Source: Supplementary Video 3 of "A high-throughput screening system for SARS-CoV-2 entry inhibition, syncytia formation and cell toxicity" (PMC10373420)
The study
The authors build a human SiHa (cervical cancer) reporter cell line to film infection by VSV-eGFP-SARS-CoV-2, a vesicular stomatitis virus carrying the SARS-CoV-2 Spike protein and an EGFP reporter. They use it to test compounds for effects on viral entry, cell-cell fusion (syncytia) and toxicity.

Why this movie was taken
It is the no-virus control for the time-lapse series of infected and compound-treated cells. The cells stably express ACE2-Cerulean (blue, membrane) and H2B-mCherry (red, nuclei; condensed or fragmented nuclei are scored as toxicity). Green is the EGFP channel, which reports infection. Four panels: blue top left, green top right, red bottom left, merge bottom right. Confocal, 20X objective with 2X zoom, one frame per hour; the printed clock (h:min:s) runs from 0 to about 21 h. The caption gives 4 to 24 h post-infection, the series' timing, although no virus was added here. Printed scale bar 50 µm.

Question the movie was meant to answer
Without virus, what happens over about a day to the cells' membranes, nuclei and EGFP signal, and do cells fuse?

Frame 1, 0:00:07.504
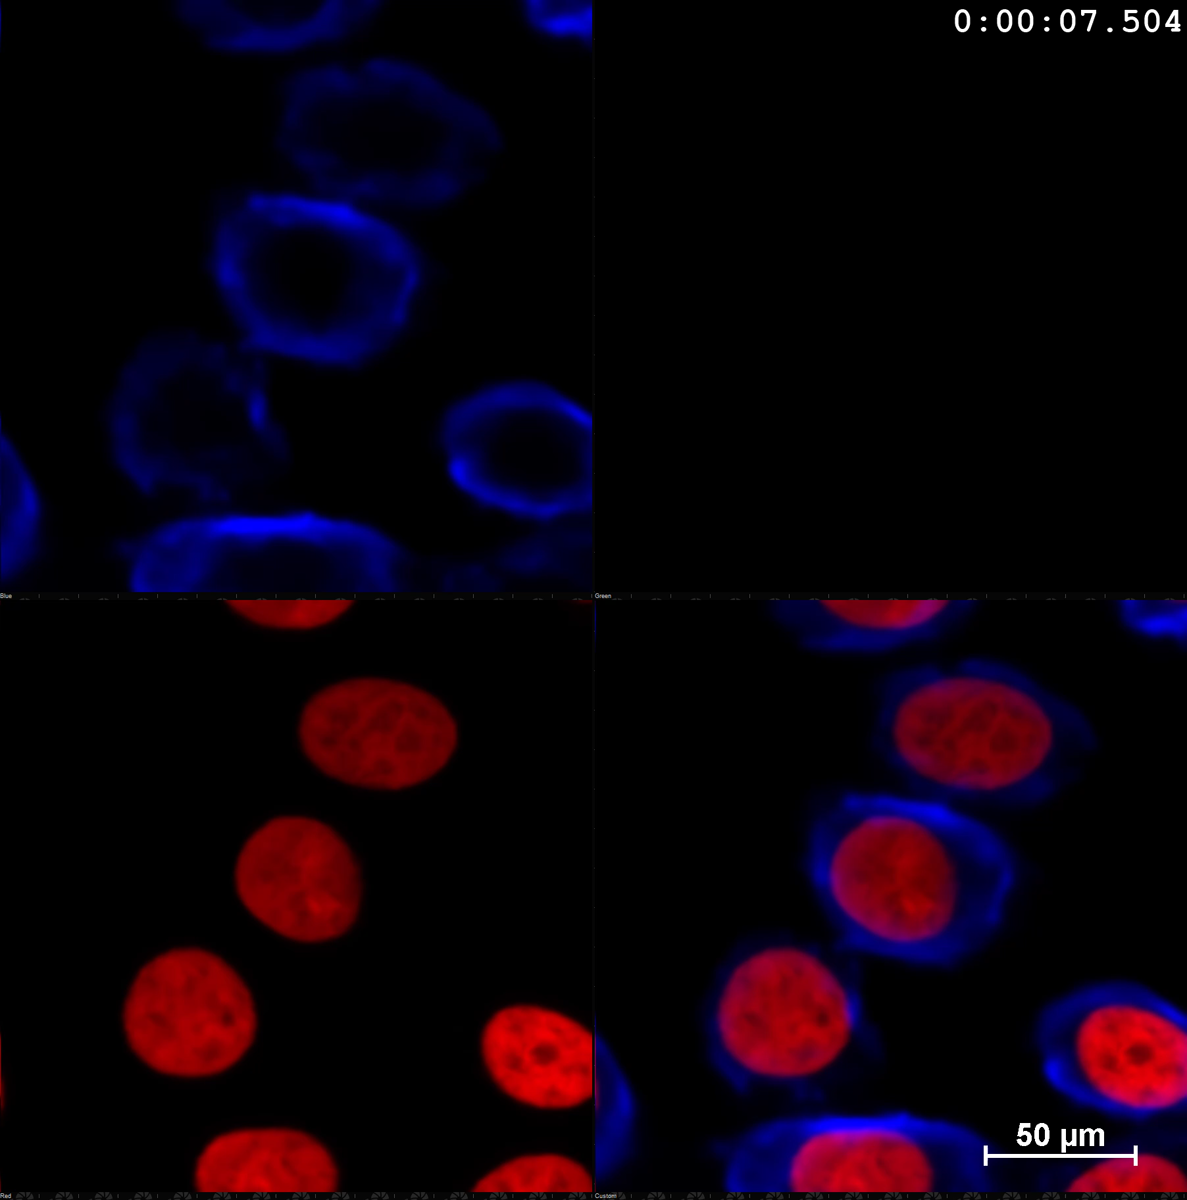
These SiHa cells are epithelial cancer cells built to be infected and watched. ACE2-Cerulean, made in the secretory pathway and delivered to the plasma membrane, is the receptor that Spike binds, while H2B-mCherry is built into nucleosomes and so reports chromatin. In infected cultures, viral gene expression would produce EGFP and put Spike on the cell surface, where it could engage ACE2 on a neighbour and drive fusion into a multinucleated syncytium. ACE2 alone is not a fusogen, so this virus-free control asks whether touching cells stay separate and healthy, and whether any signal appears in the EGFP channel without infection.

At the start the cells are uninfected, intact and in interphase. Each fully visible cell has one smooth, round or oval nucleus, with dark gaps in the H2B that are probably nucleoli, and no chromatin is condensed or fragmented. ACE2 rings each nucleus, strongest along parts of the cell edge but also present in the cytoplasm, probably in transit. Its level differs between cells, as does H2B, probably reflecting uneven transgene expression. Some neighbours lie close enough to touch, yet their outlines remain distinct. EGFP is undetectable. By the printed bar these nuclei would span about 40–50 µm, unusually large, so I would not rely on absolute sizes.

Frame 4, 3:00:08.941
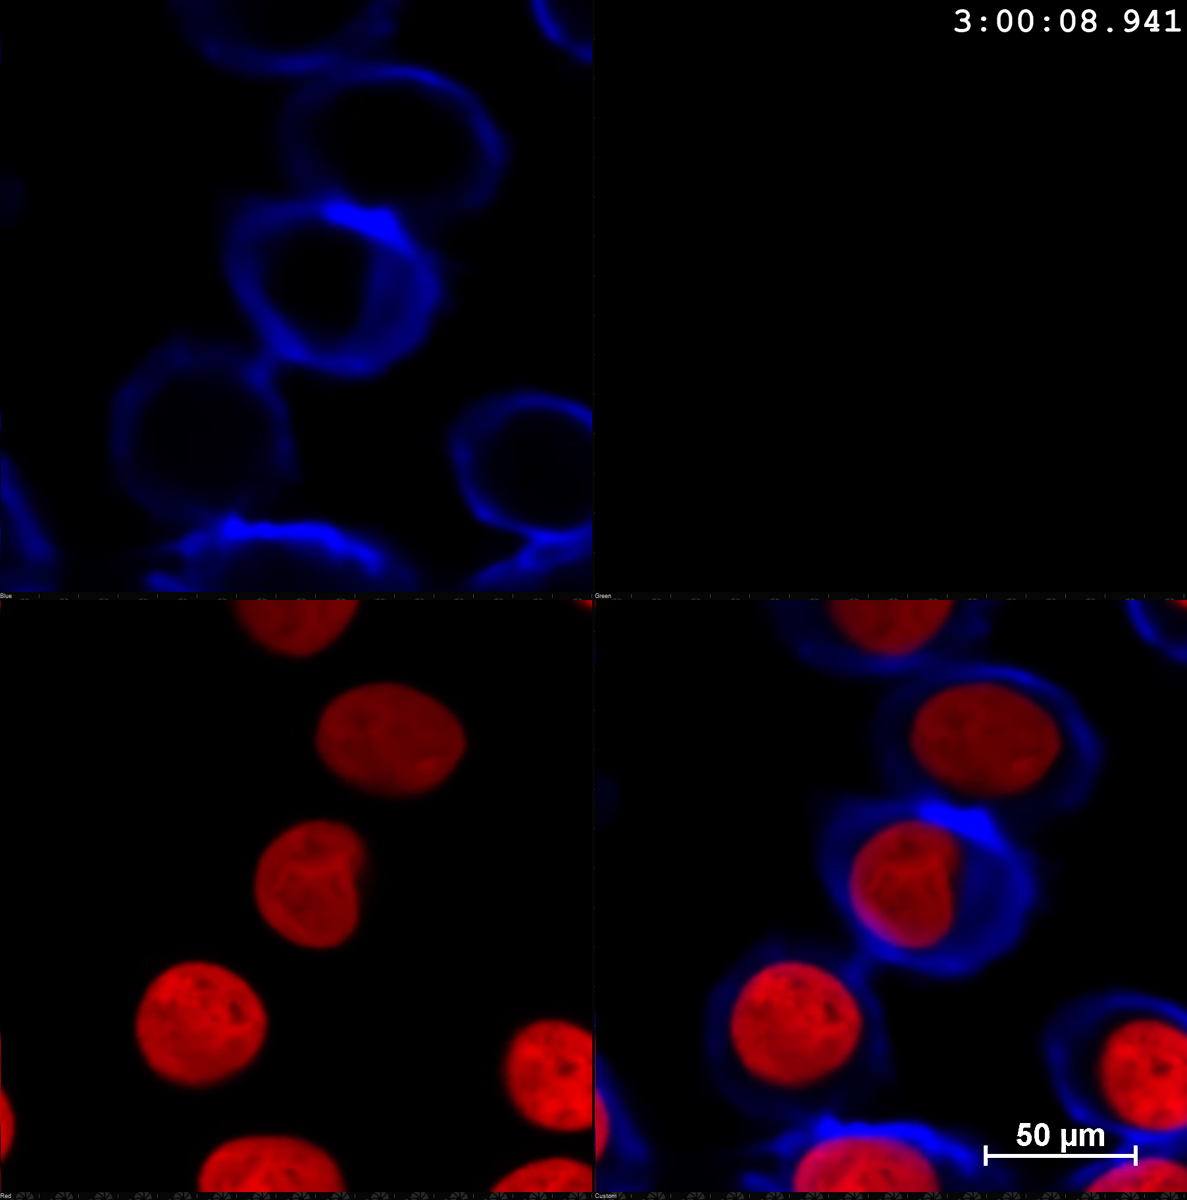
The uninfected cells keep remodelling their edges and contacts without fusing. The middle cell and its upper neighbour already touch, or nearly touch, at the start, and their nuclei stay the same distance apart. ACE2 along that border brightens by one hour, dims at two and is brightest at three, so it fluctuates rather than building steadily. Two apposed membranes, or a membrane fold, would add their signals there, so this need not mean that ACE2 is recruited to the contact. The right-hand cell, separate from the cell below it at the start, now meets it. Where these borders can be followed, each cell keeps its own ACE2 outline and single nucleus, as expected without Spike.

The middle cell's nucleus has a notch in its side, seen at one hour, partly veiled by dim H2B at two and distinct again at three, with ACE2-containing cytoplasm beside it. Probably the cytoskeleton or a crowded Golgi–centrosome region presses on a deformable nucleus, though slight focus shifts could vary its outline. Its H2B is neither condensed nor fragmented, so this does not look like toxicity. EGFP remains undetectable, and no cell in view has entered mitosis.

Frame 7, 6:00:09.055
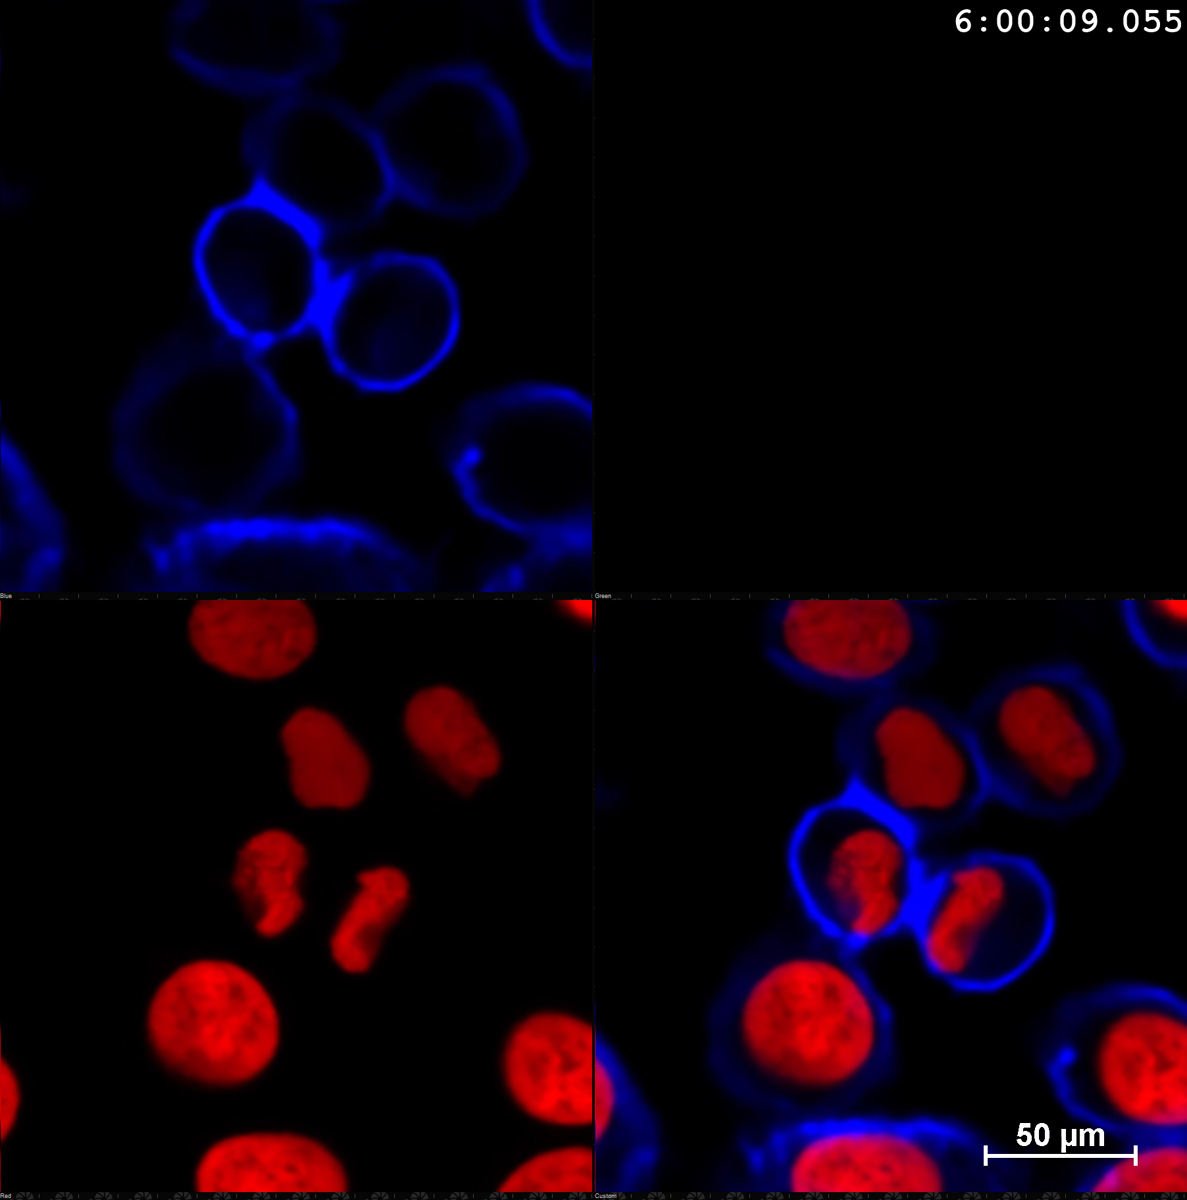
The uninfected cells are proliferating: two neighbours divide in quick succession. The upper one is in interphase at four hours, has a metaphase plate by five, and is now two daughters with decondensing chromatin, so the visible mitosis took under two hours. The middle cell's H2B turns granular at five hours, as expected in prophase; its nucleus also swells by about a fifth in this section and loses its notch, and a compact ACE2 patch lies over it, probably endosomes or Golgi. Its curved, bar-like chromatin masses now lie in two separate daughters, as in telophase. The cell at the upper edge probably also divided: at four hours it was rounded with compact chromatin, at five it had a slightly ragged nucleus, and by six a smooth one.

ACE2 outlines the middle cell's daughters sharply, probably because rounding steepens and concentrates the membrane while mitosis slows trafficking. The brightest signal, between them, fits apposed membranes left by the cleavage furrow.

This condensation resolves into paired nuclei, unlike toxic pyknosis, and each daughter has its own ACE2 outline, so these paired nuclei are not syncytia. EGFP stays undetectable.

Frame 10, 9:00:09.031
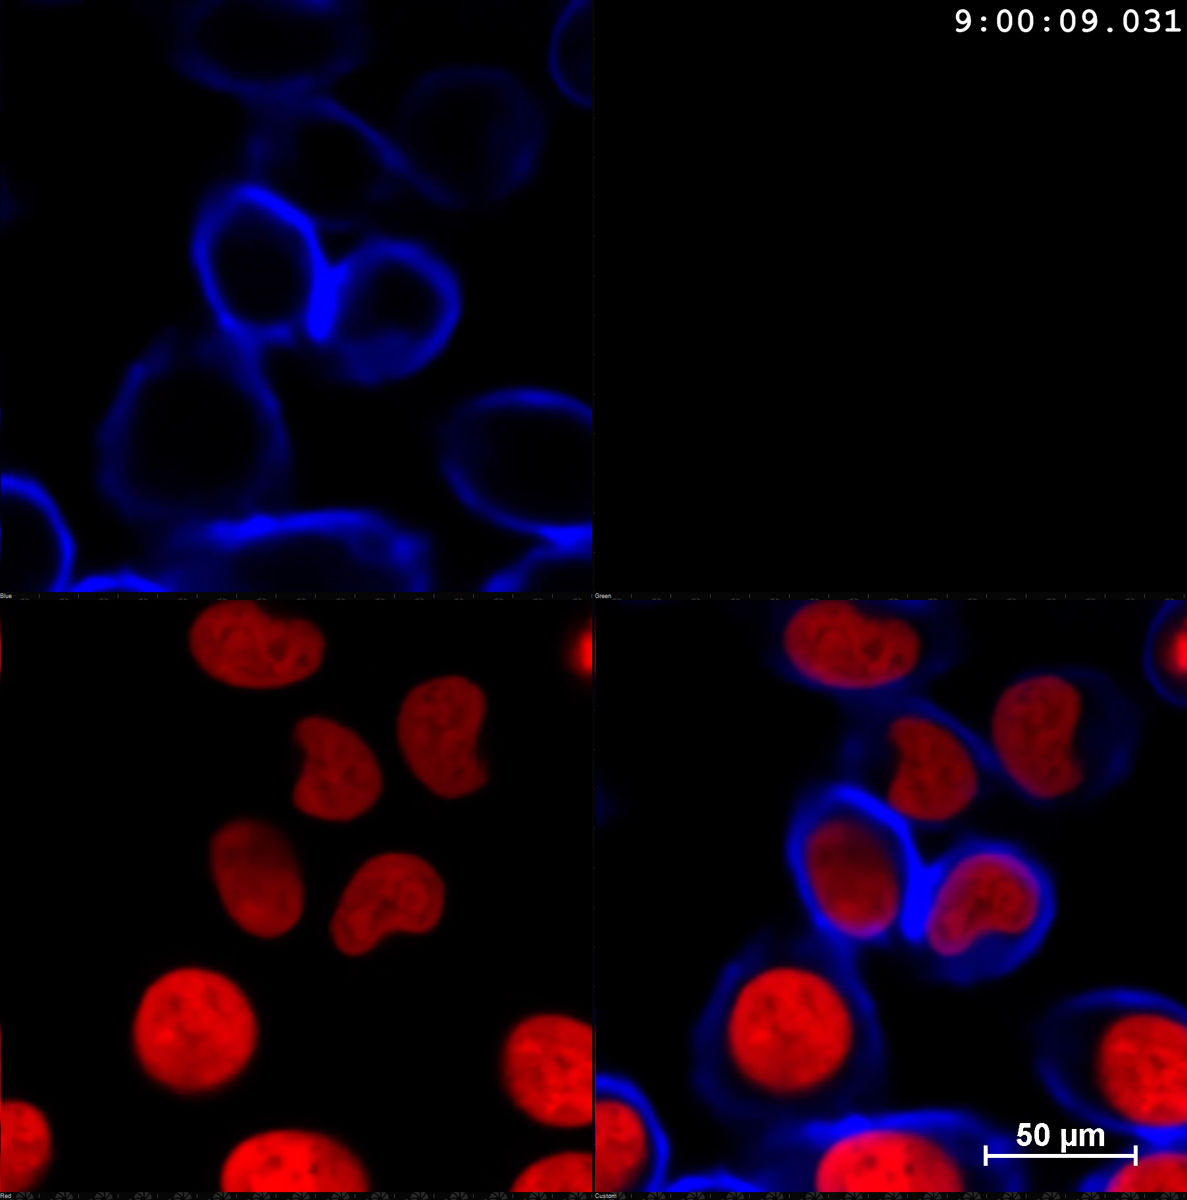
The new daughters have left mitosis and are rebuilding interphase cells. The middle pair changes fastest: within an hour its bar-like chromatin becomes smooth oval nuclei, and H2B dims as decondensing chromatin spreads through a larger volume. Change then slows, and dark gaps, probably re-forming nucleoli, become clearer in several daughters.

Several daughter nuclei are notched on the side facing away from their sister. Spindle poles, and so centrosomes, lie on that side after anaphase, which supports the earlier Golgi–centrosome idea. In the middle pair's right-hand daughter, ACE2-rich cytoplasm fills the notch, consistent with resumed secretory traffic, while its sharp mitotic rim softens as the cell respreads.

The sisters stay in contact across a bright ACE2 border but do not merge. A cell at the left edge, with compact H2B and a ragged outline at seven hours, has a rounded nucleus and smooth rim by eight; it probably divided, though much lies out of view. EGFP remains undetectable.

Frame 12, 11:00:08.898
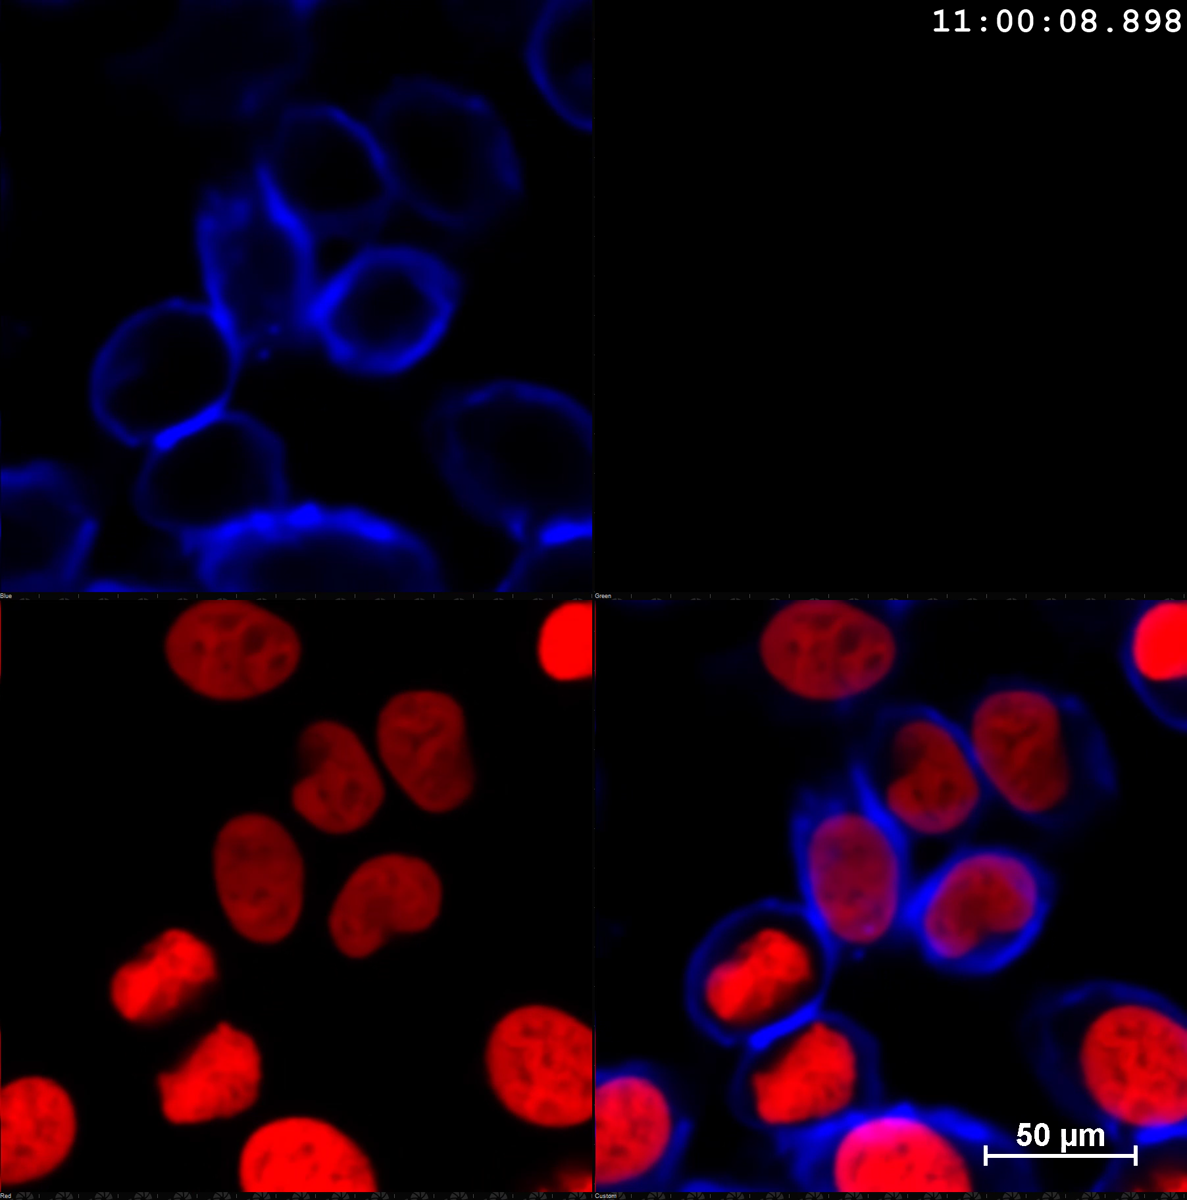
Another uninfected cell divides, the one below and left of the middle pair. Its nucleus is round and intact at nine hours. By ten, its H2B marks condensed chromosomes in an open crescent and ACE2 forms an even ring around the rounded cell, fitting prometaphase. A patch of ACE2 lies in the crescent's hollow, probably endosomes or Golgi-derived membrane clustered near a spindle pole. By eleven hours two daughters hold compact, irregular chromatin, as in telophase, with a bright ACE2 border between them. Anaphase and furrowing therefore fell within that last hour, and neither chromatin mass looks fragmented as in death.

The ACE2 border between the older middle sisters dims from ten hours and by eleven begins to resolve into two edges, but signal still links them. As it dims, ACE2 signal appears over the left sister's nucleus, so the optical section probably grazes more of that cell's surface. The contact may have loosened, but a change in cell height or focus explains the dimming as well. Separate outlines and single nuclei show no fusion. Several nuclear notches deepen and then become shallower, suggesting reversible indentation, though focus may contribute. EGFP remains undetectable.

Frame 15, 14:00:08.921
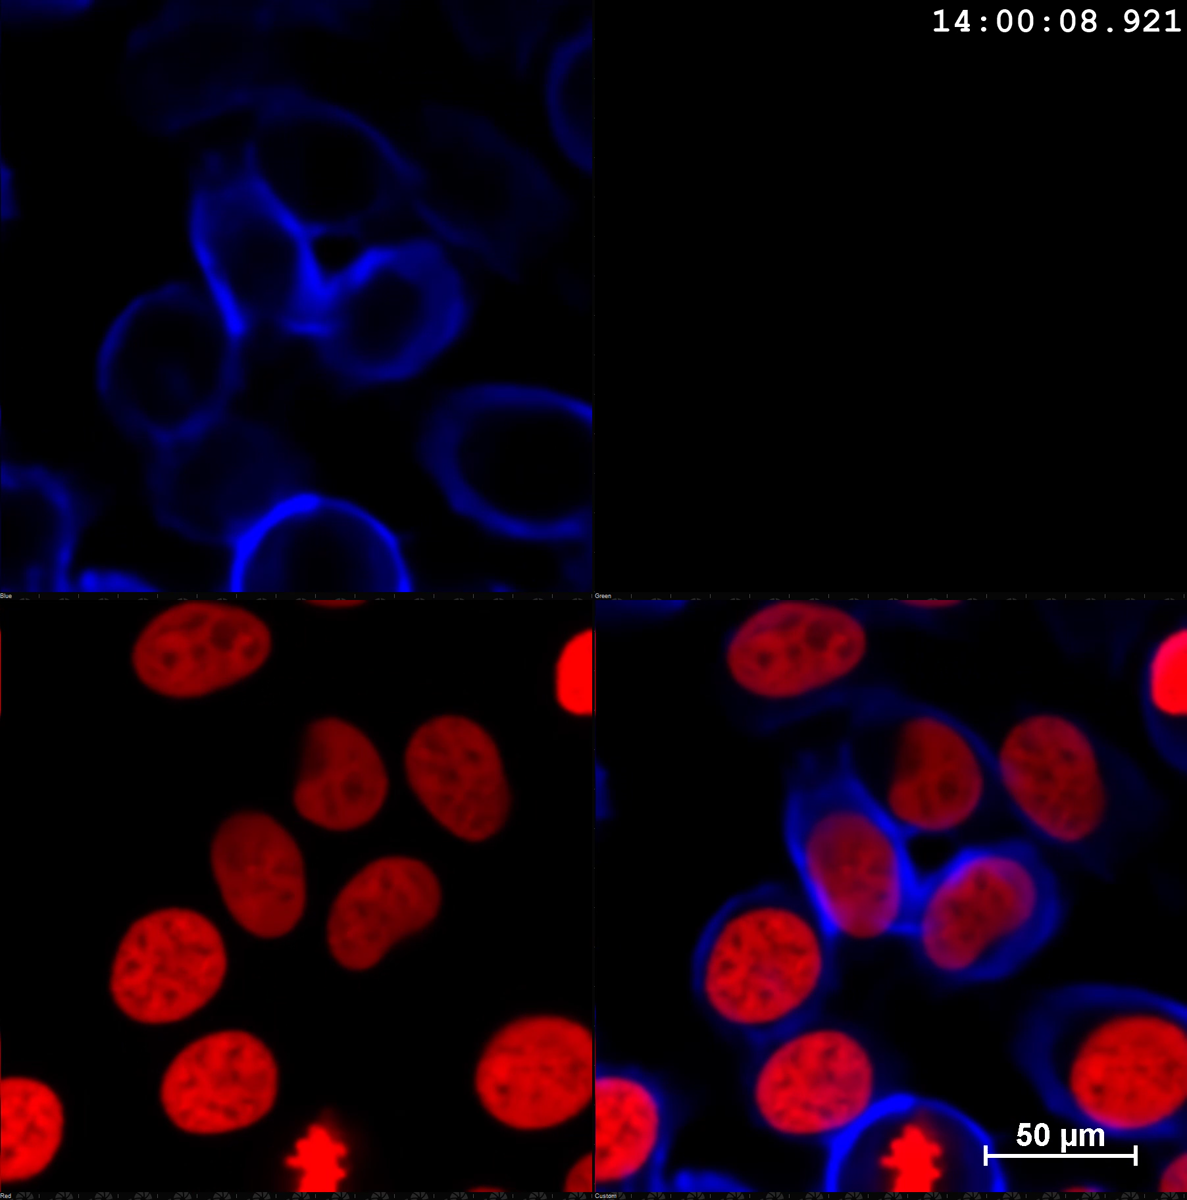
Another uninfected cell, at the lower edge, enters mitosis. At thirteen hours it is spread, with a smooth, intact nucleus; by fourteen its H2B forms a narrow, jagged plate seen edge-on, fitting metaphase or late prometaphase. Nuclear envelope breakdown and chromosome alignment therefore probably took about an hour or less. Condensation could have begun earlier, because this nucleus is too bright at thirteen hours to show chromatin texture. Its broad ACE2 outline has become a narrower, even arc, as expected when cortical tension and internal pressure round a mitotic cell, although part of it lies out of view.

The newest daughters decondense their chromatin mostly in the first hour, from compact masses to oval nuclei, then enlarge slowly as dark gaps sharpen. Their bright shared ACE2 border drops within an hour and is weaker still by fourteen, probably as they respread, yet they remain two cells.

The older middle sisters' border is bright again at thirteen hours, just as the signal over the left nucleus disappears, and both reverse partly by fourteen. That pairing favours cell height or focus over a contact lost and remade. The two sisters and their upper neighbour now surround a small gap, each keeping its own nucleus, with no sign of fusion. EGFP remains undetectable.

